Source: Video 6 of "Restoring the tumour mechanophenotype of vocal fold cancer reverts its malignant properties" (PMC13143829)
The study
The authors compare cell lines derived from patients with early (T1) and advanced (T3) vocal fold cancer with non-cancerous keratinocytes, and test how adhesion, matrix stiffness and mechanical stimulation affect their behaviour.

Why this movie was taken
It belongs to a set filming T1 and T3 cells on soft gels, stiffer gels and rigid plastic. Here T3 cells (UT-SCC-103, from a glottic laryngeal cancer) are on plastic coated with collagen I and fibronectin, in normal culture medium with no drug. They were seeded sparsely as single cells (about 5,000 per square cm in 24-well plates); the medium was changed every second day. Single panel, greyscale transmitted-light view with no fluorescent marker. Incucyte ZOOM, 10x objective, one image every 2 h for 116 h according to the caption (the methods say 96 h). Each time point may be repeated over several video frames. No clock or scale bar is visible in the first and last frames.

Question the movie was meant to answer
How do the number of T3 cells and the area they cover behave over several days on this rigid, coated surface?

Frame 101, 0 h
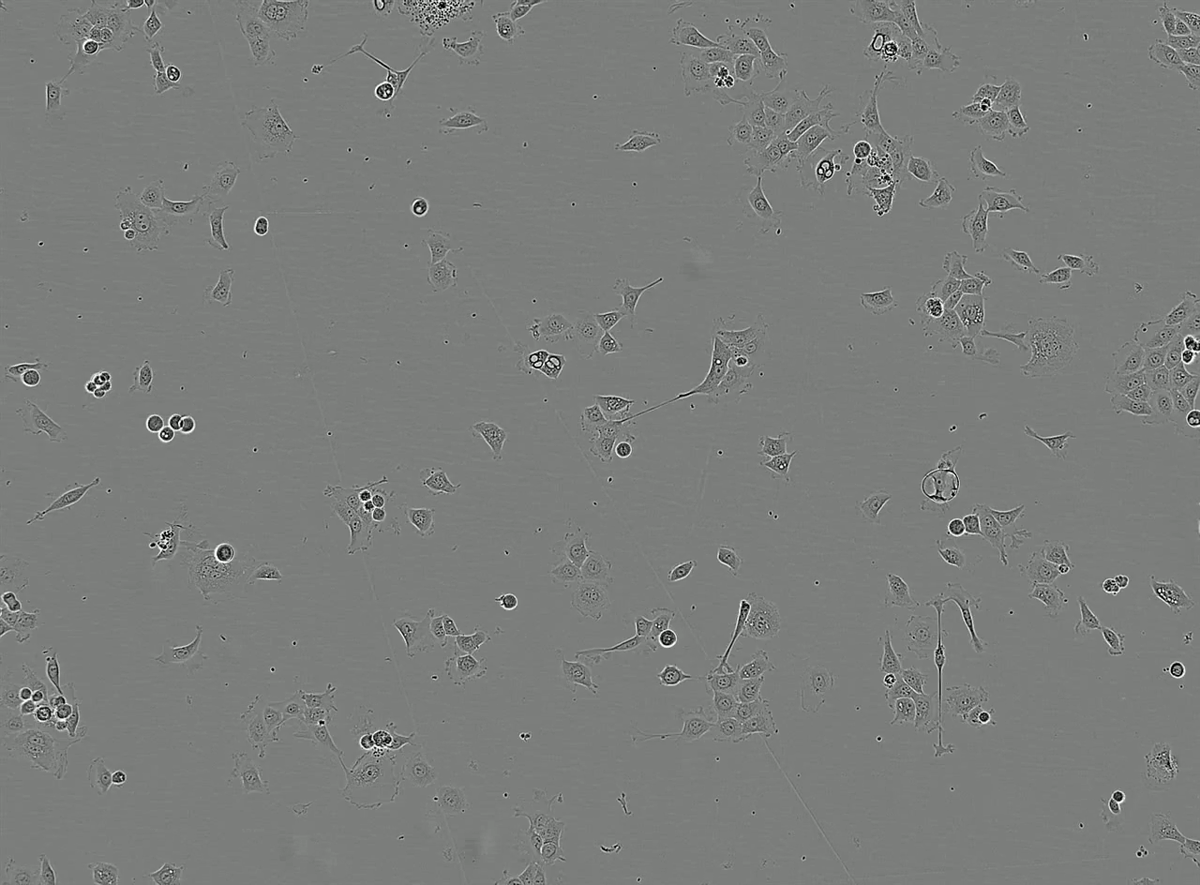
These are T3 carcinoma cells, epithelial cells from an advanced vocal fold tumour, given a surface that makes attachment easy. In adherent epithelial cells generally, integrins bind collagen I and fibronectin and link them to actin. Rigid plastic resists the pull of that actin, so focal adhesions mature and the cells spread, crawl and pass cell-cycle checkpoints that depend on anchorage. Cadherin junctions hold neighbours together, so islands can grow both by division and by cells joining. The experiment asks how cell number and covered area rise over several days when stiffness and ligand are not limiting.

The label clock starts at the eleventh image, so about 20 h of filming at one image every 2 h precede it; each later image is likewise 2 h on, although the labels step by about 2.5 h. The cells were already attached and mostly spread in the first image, and in these 20 h their cover has crept from about a sixth to just over a fifth of the substrate. Many are still single, flat and angular with ruffled edges; others now sit in islands of a few to a couple of dozen, which early division, migration or clumped seeding could produce. Most of the substrate is bare, leaving ample room to expand. The population is uneven: a few cells are drawn into long thin processes, some are very large and flat (possibly polyploid), and some contain big vacuoles. Rounded, refractile cells, alone or on islands, could be mitotic, poorly attached or dying; one frame cannot separate these, although the granular, blebbed ones look to be degenerating.

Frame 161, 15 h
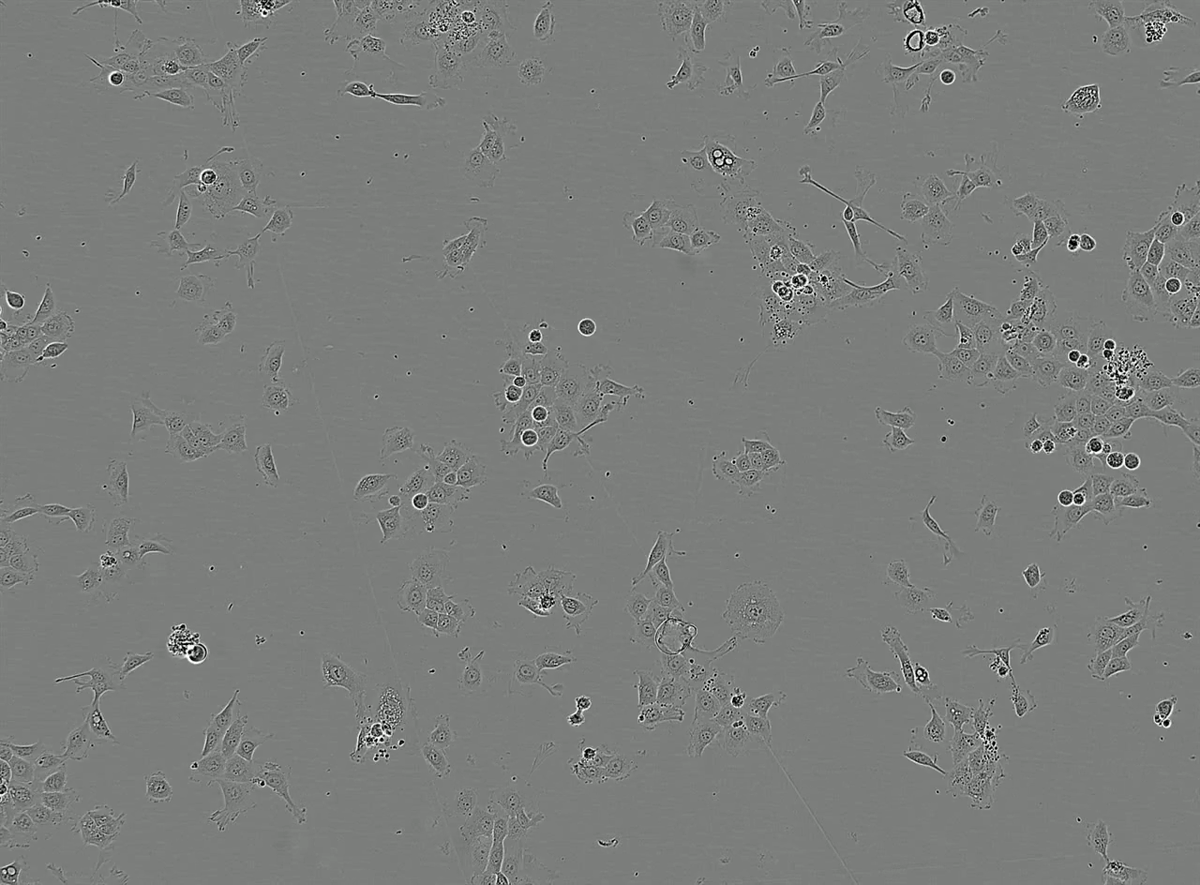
The T3 population is growing by division and by islands joining, while losing some cells. One lone cell on open ground below the central right-hand islands is a single flat cell at 10 h, two compact rounded cells at 12 h and a flat pair by 15 h, so at least some rounding is mitotic. In dividing cells generally, adhesions are partly dismantled and the cortex stiffens, then the daughters respread. Other rounded doublets, several on or beside islands, are probably dividing too.

Migration rearranges the islands. A chain of cells bridging groups at 10 h has broken up by 12 h, whereas two right-hand islands have converged into a nearly continuous sheet, suggesting that contacts are cohesive but still remodelled.

The huge vacuolated cell between those islands was broadly spread at 12 h; a granular, blebbed cluster occupies its place at 15 h, so it probably died. Covered area has risen modestly, and most substrate remains bare, so space is not yet limiting.

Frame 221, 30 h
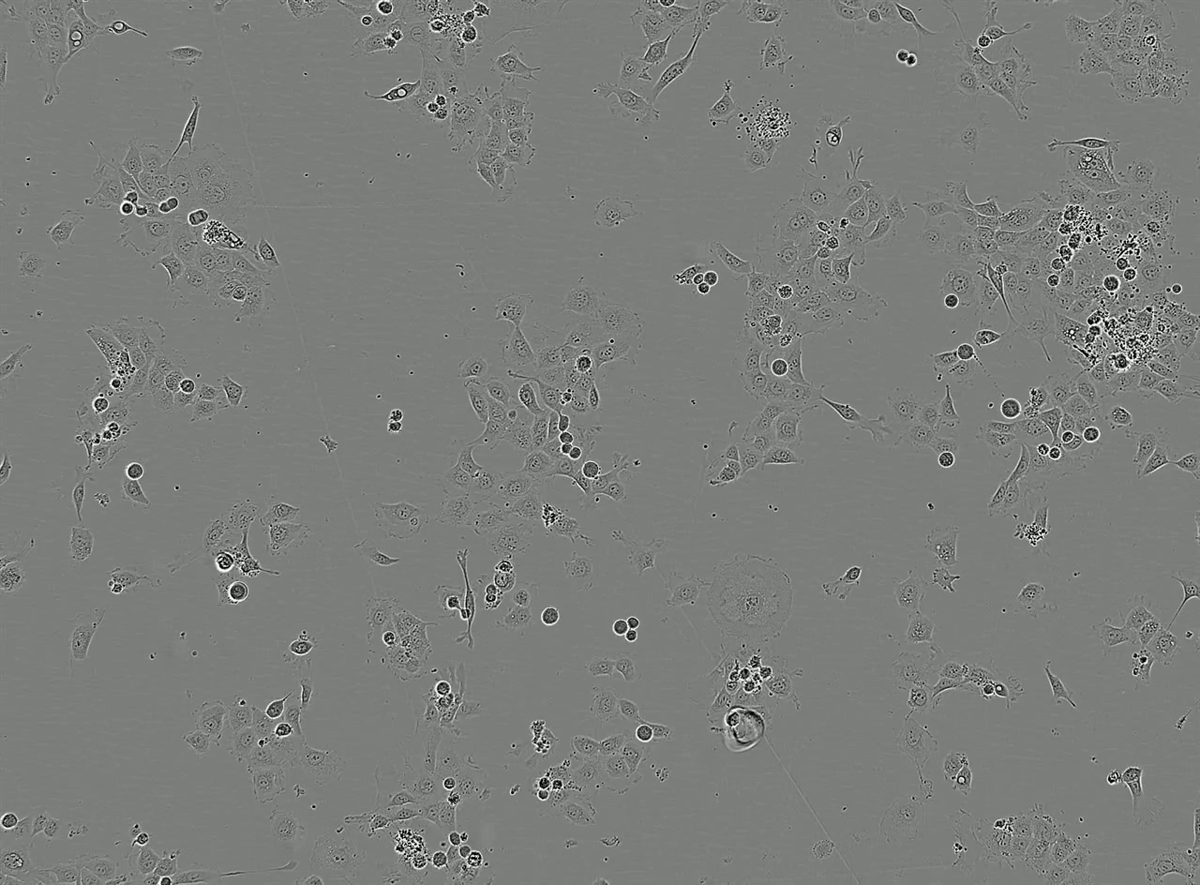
The T3 cells are still gaining ground, but expansion now comes with heavy local cell loss. Islands merge as cells crawl and divide: the two central islands join into one elongated sheet by about 27 h, and the right-hand islands fuse by 22 h. Their junctions remain remodelable, because the lower part of that right-hand sheet partly pulls away again from 25 h.

Within the densest right-hand sheet, one granular cluster grows into a broad patch of fragments and rounded cells, most rapidly after 22 h. This patch persists rather than respreading, so it is mainly death or extrusion, although some mitotic cells may be mixed in. Local crowding, unstable genomes or weak adhesion could contribute; lack of space overall cannot, since most substrate is still bare.

The vacuolated cell above the upper central island is flat until 25 h, swollen and bilobed at 27 h, and fragmented by 30 h, perhaps after failed mitosis. In contrast, the giant flat cell lower down spreads further without visibly dividing, consistent with polyploidy or senescence.

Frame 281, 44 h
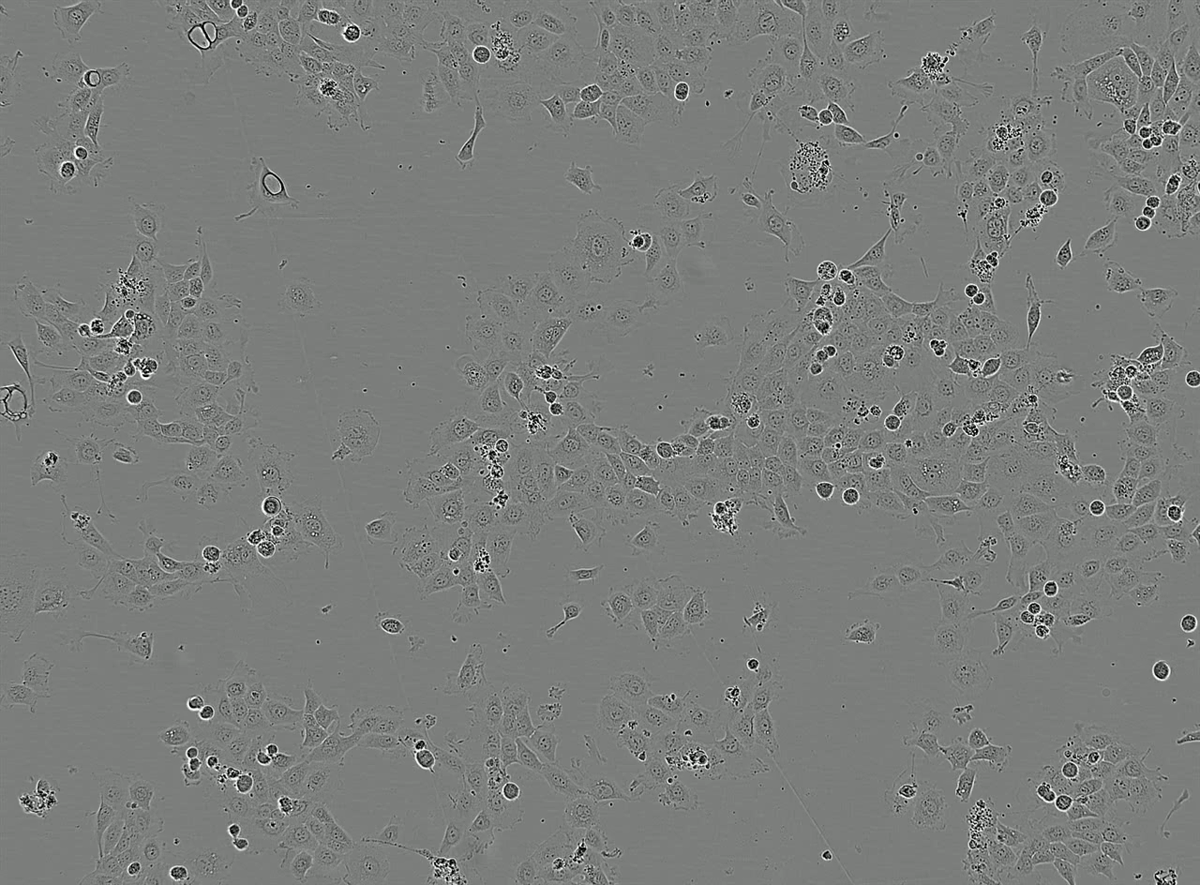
The T3 population now expands faster than it loses cells, and separate islands are becoming one connected epithelium. The right-hand islands link up by about 35-37 h, and the central islands join them by about 39 h, so a broad cohesive band crosses ground that was bare at 30 h. Flat cells also spread along the top and lower left. Division and migration probably both contribute, since paired rounded cells keep appearing while sheet edges shift.

The heavy death in the right-hand sheet did not spread as a front. The debris patch breaks up after 32 h into smaller clusters lying among intact flat cells, probably through detachment and cell movement, perhaps with some engulfment. Toward the upper right, part of that formerly dense sheet has thinned and opened, so gain and loss coexist.

The giant flat cell stays spread until 35 h but has collapsed into fragments by 37 h; if it was polyploid or senescent, that state was not stable here. Considerable bare substrate remains.

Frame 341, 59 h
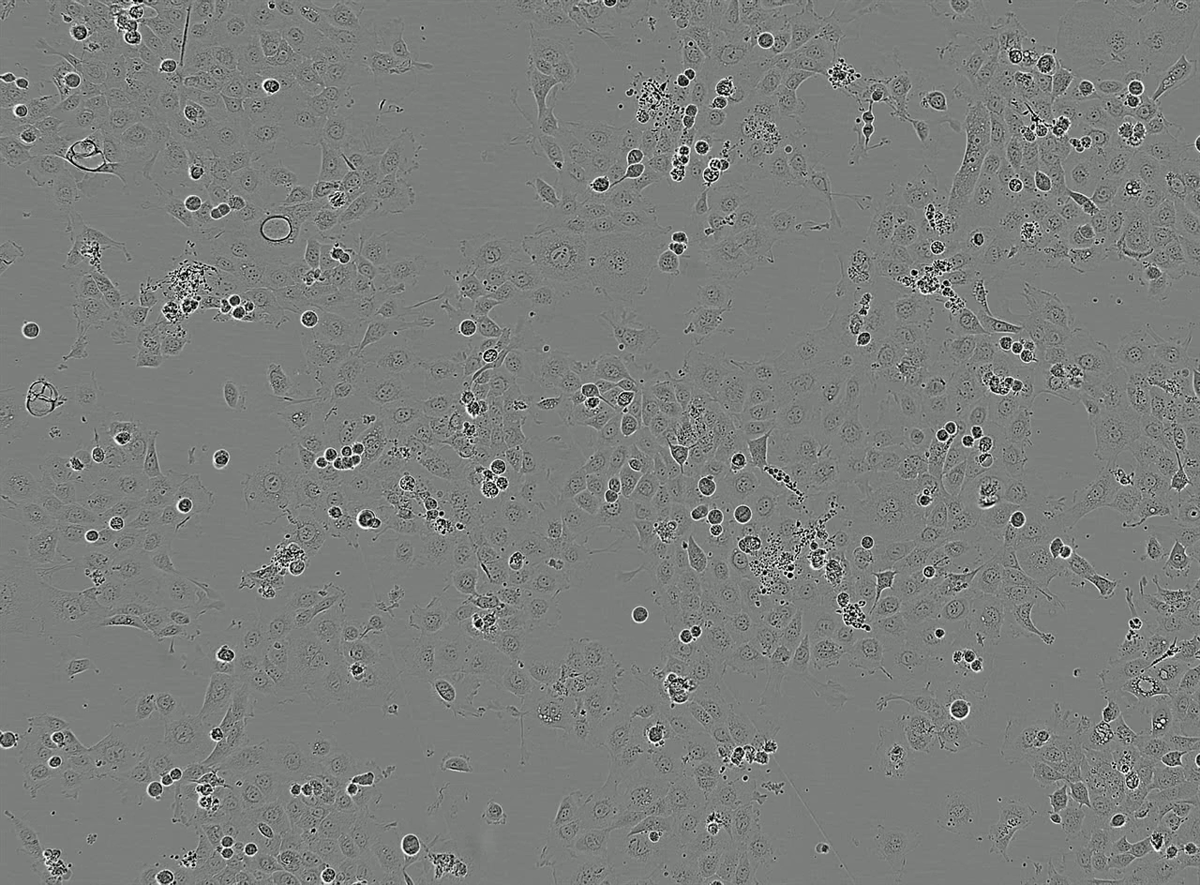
The T3 carcinoma cells are now filling the gaps between their islands, so covered area rises clearly despite continuing death. By about 57-59 h the left-hand islands have met the central sheet, the upper-left group has spread over previously bare ground, and only a narrowed gap separates much of the upper-right island from the band below. That gap closes unevenly: a debris-laden chain across it breaks by 49-52 h, then flat cells advance from both sides and a new cell bridge forms by 59 h. Rounded pairs and small groups recur among flat cells, so division probably supplies cells while lamellipodial crawling distributes them.

In the central-right sheet, granular debris gathers again from about 49 h and persists, yet neighbours stay spread around it. This fits local death and extrusion within a viable epithelium, although the trigger is unknown.

Several hugely vacuolated cells on the left persist throughout, so a large vacuole does not mean rapid death.

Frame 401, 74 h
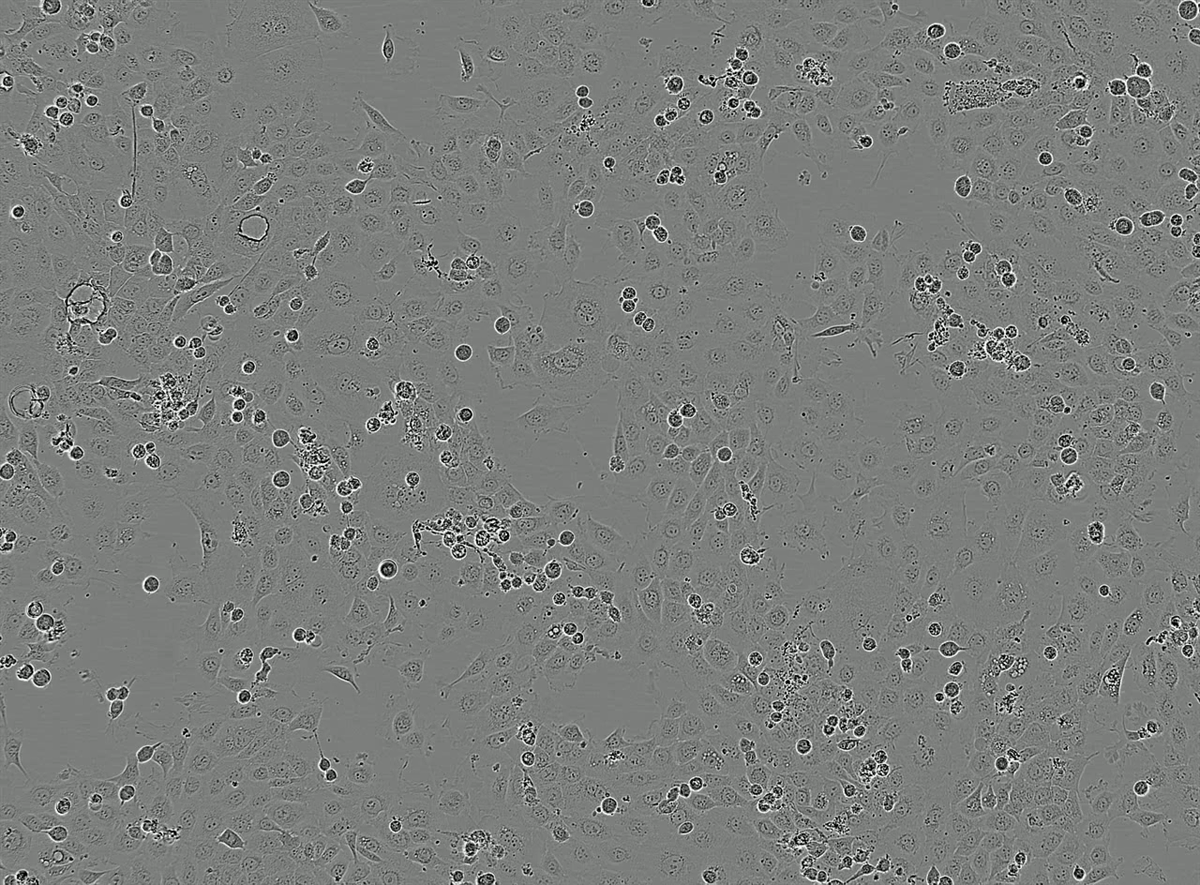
The T3 sheet is closing its gaps by collective movement as well as by adding cells. On the left, the upper sheet advances toward the lower cells while those move up to meet it, and the ground between them is largely covered by about 69-72 h. Debris clusters on the two sides are carried toward each other, mostly after 64 h, and a vacuolated cell travels steadily with the upper sheet. Such shared displacement suggests that crawling cells pull attached neighbours, probably through cadherin junctions. The gap between the upper-left and upper-central cells also fills.

Coverage is not gained everywhere at once. Bare ground opens in the central sheet, and at lower left about half the ground is still bare until 69 h; cells then close on it from above and below, leaving about a quarter bare by 74 h. Cohesion still yields in places, perhaps under traction as cells pull apart.

Rounded pairs remain frequent, consistent with continuing division, but granular clusters persist too. Since debris moves with the sheet, a cluster's new position need not mark a new site of death. The elongated giant cell at upper right draws out one side into a long strand by 64-67 h, while its body stays flat at the top of that strand until 72 h. A granular sprawl occupies the body's place at 74 h, so the cell has probably died.

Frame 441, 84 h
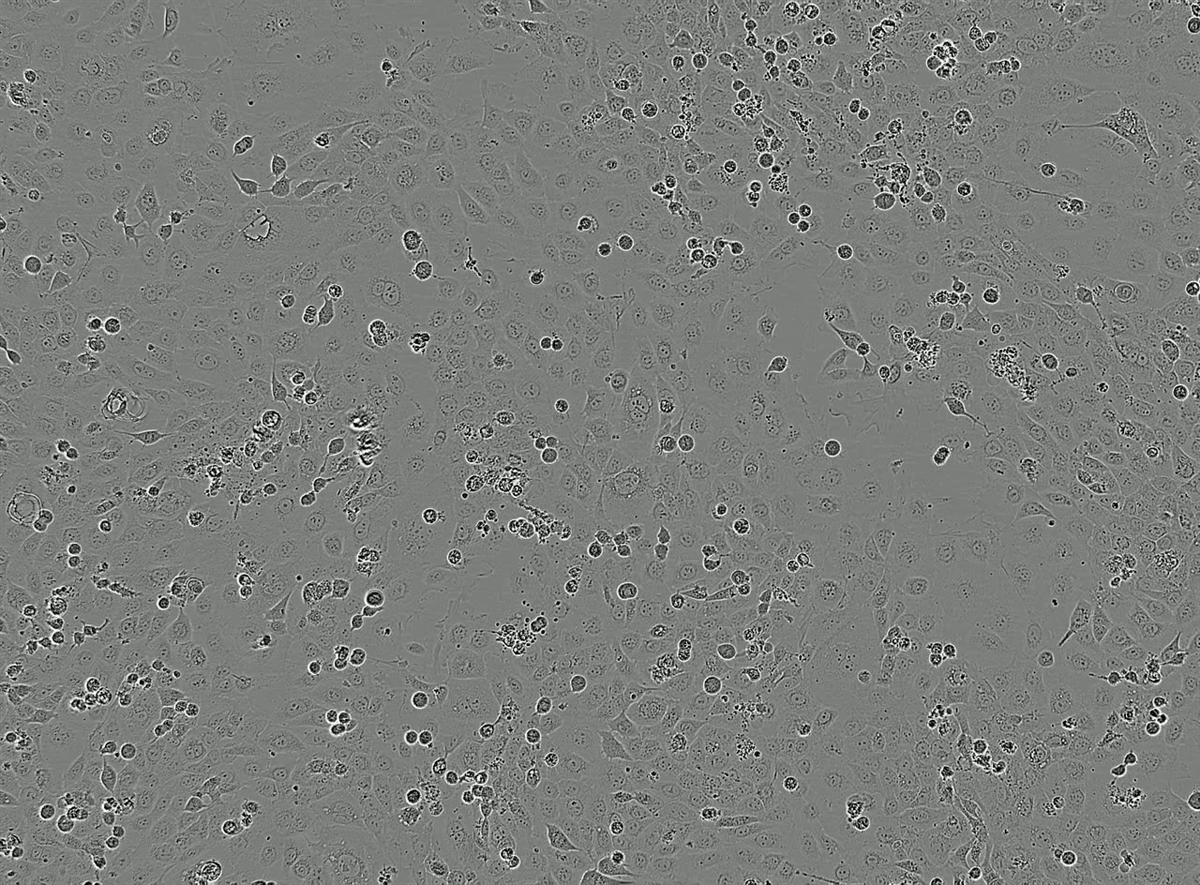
The T3 sheet finishes closing its lower-left gap mainly by migration. Cells have already covered much of that ground by 77 h, leaving a bare stretch against the left edge; flat cells cross it by 79 h, and it is nearly covered by 82 h. Spreading and crawling by cells from both margins fits filling at this speed better than doubling of the local cells. Two vacuolated cells at the left edge move down with the sheet, whereas the third, higher up, hardly shifts, so flow is regional. Of the moving pair, the inner one's vacuole shrinks and crumples by 84 h, perhaps through rupture or fluid loss. After 82 h the central cells, too, begin to move downward together, by roughly half a cell width in one image.

Rounded pairs and small groups become common on the newly covered ground, consistent with division, though some may be dying.

Cell loss also continues. The granular body at upper right breaks into scattered clumps by 79 h, and rounded cells and debris gather around there by 84 h, most clearly after 82 h. The central-right gap remains partly open, so the monolayer is not yet complete.

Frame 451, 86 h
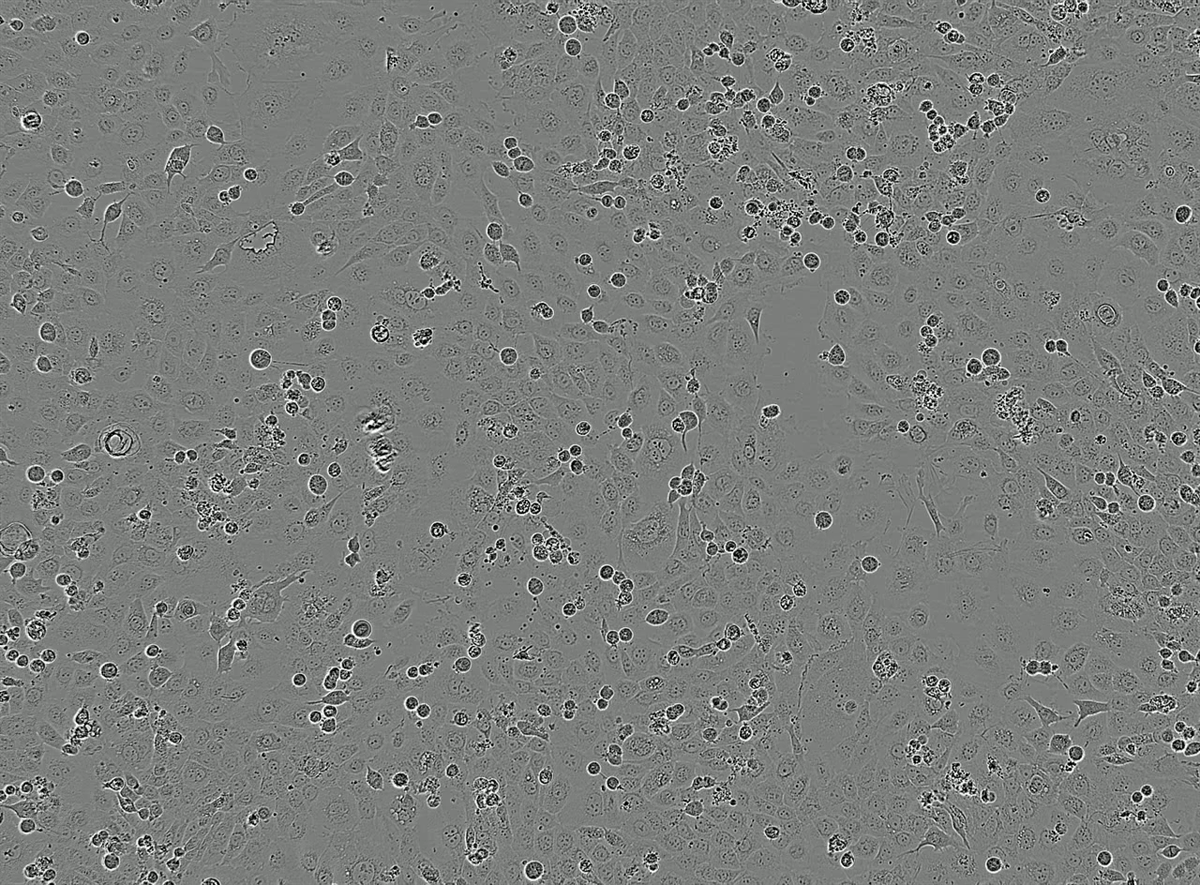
The T3 sheet is being remodelled by collective movement. Flat cells, two giant cells near the centre and much of the attached debris move downward together, while the upper-left vacuolated cell hardly moves over the plate. Part of the apparent shift is image offset, since marks on the vessel move too, but the central cells outrun those marks, so coupled cells really flow.

The central-right gap changes shape rather than simply closing. Along its right side, the angular, partly retracted cells give way to a flatter margin, and spread cells cover much of its lower-right arm. The upper part stays bare, perhaps because traction draws cells away as others advance.

Retraction is sometimes reversible: the angular giant cell at upper right seems to have respread into a broad, granular flat cell. The crumpled vacuolated cell on the left is now smoothly round, so its earlier collapse was not immediate terminal rupture.

Rounded cells and debris remain dense in the upper-central sheet. Because they move with it, two hours cannot separate new death or division from transport.

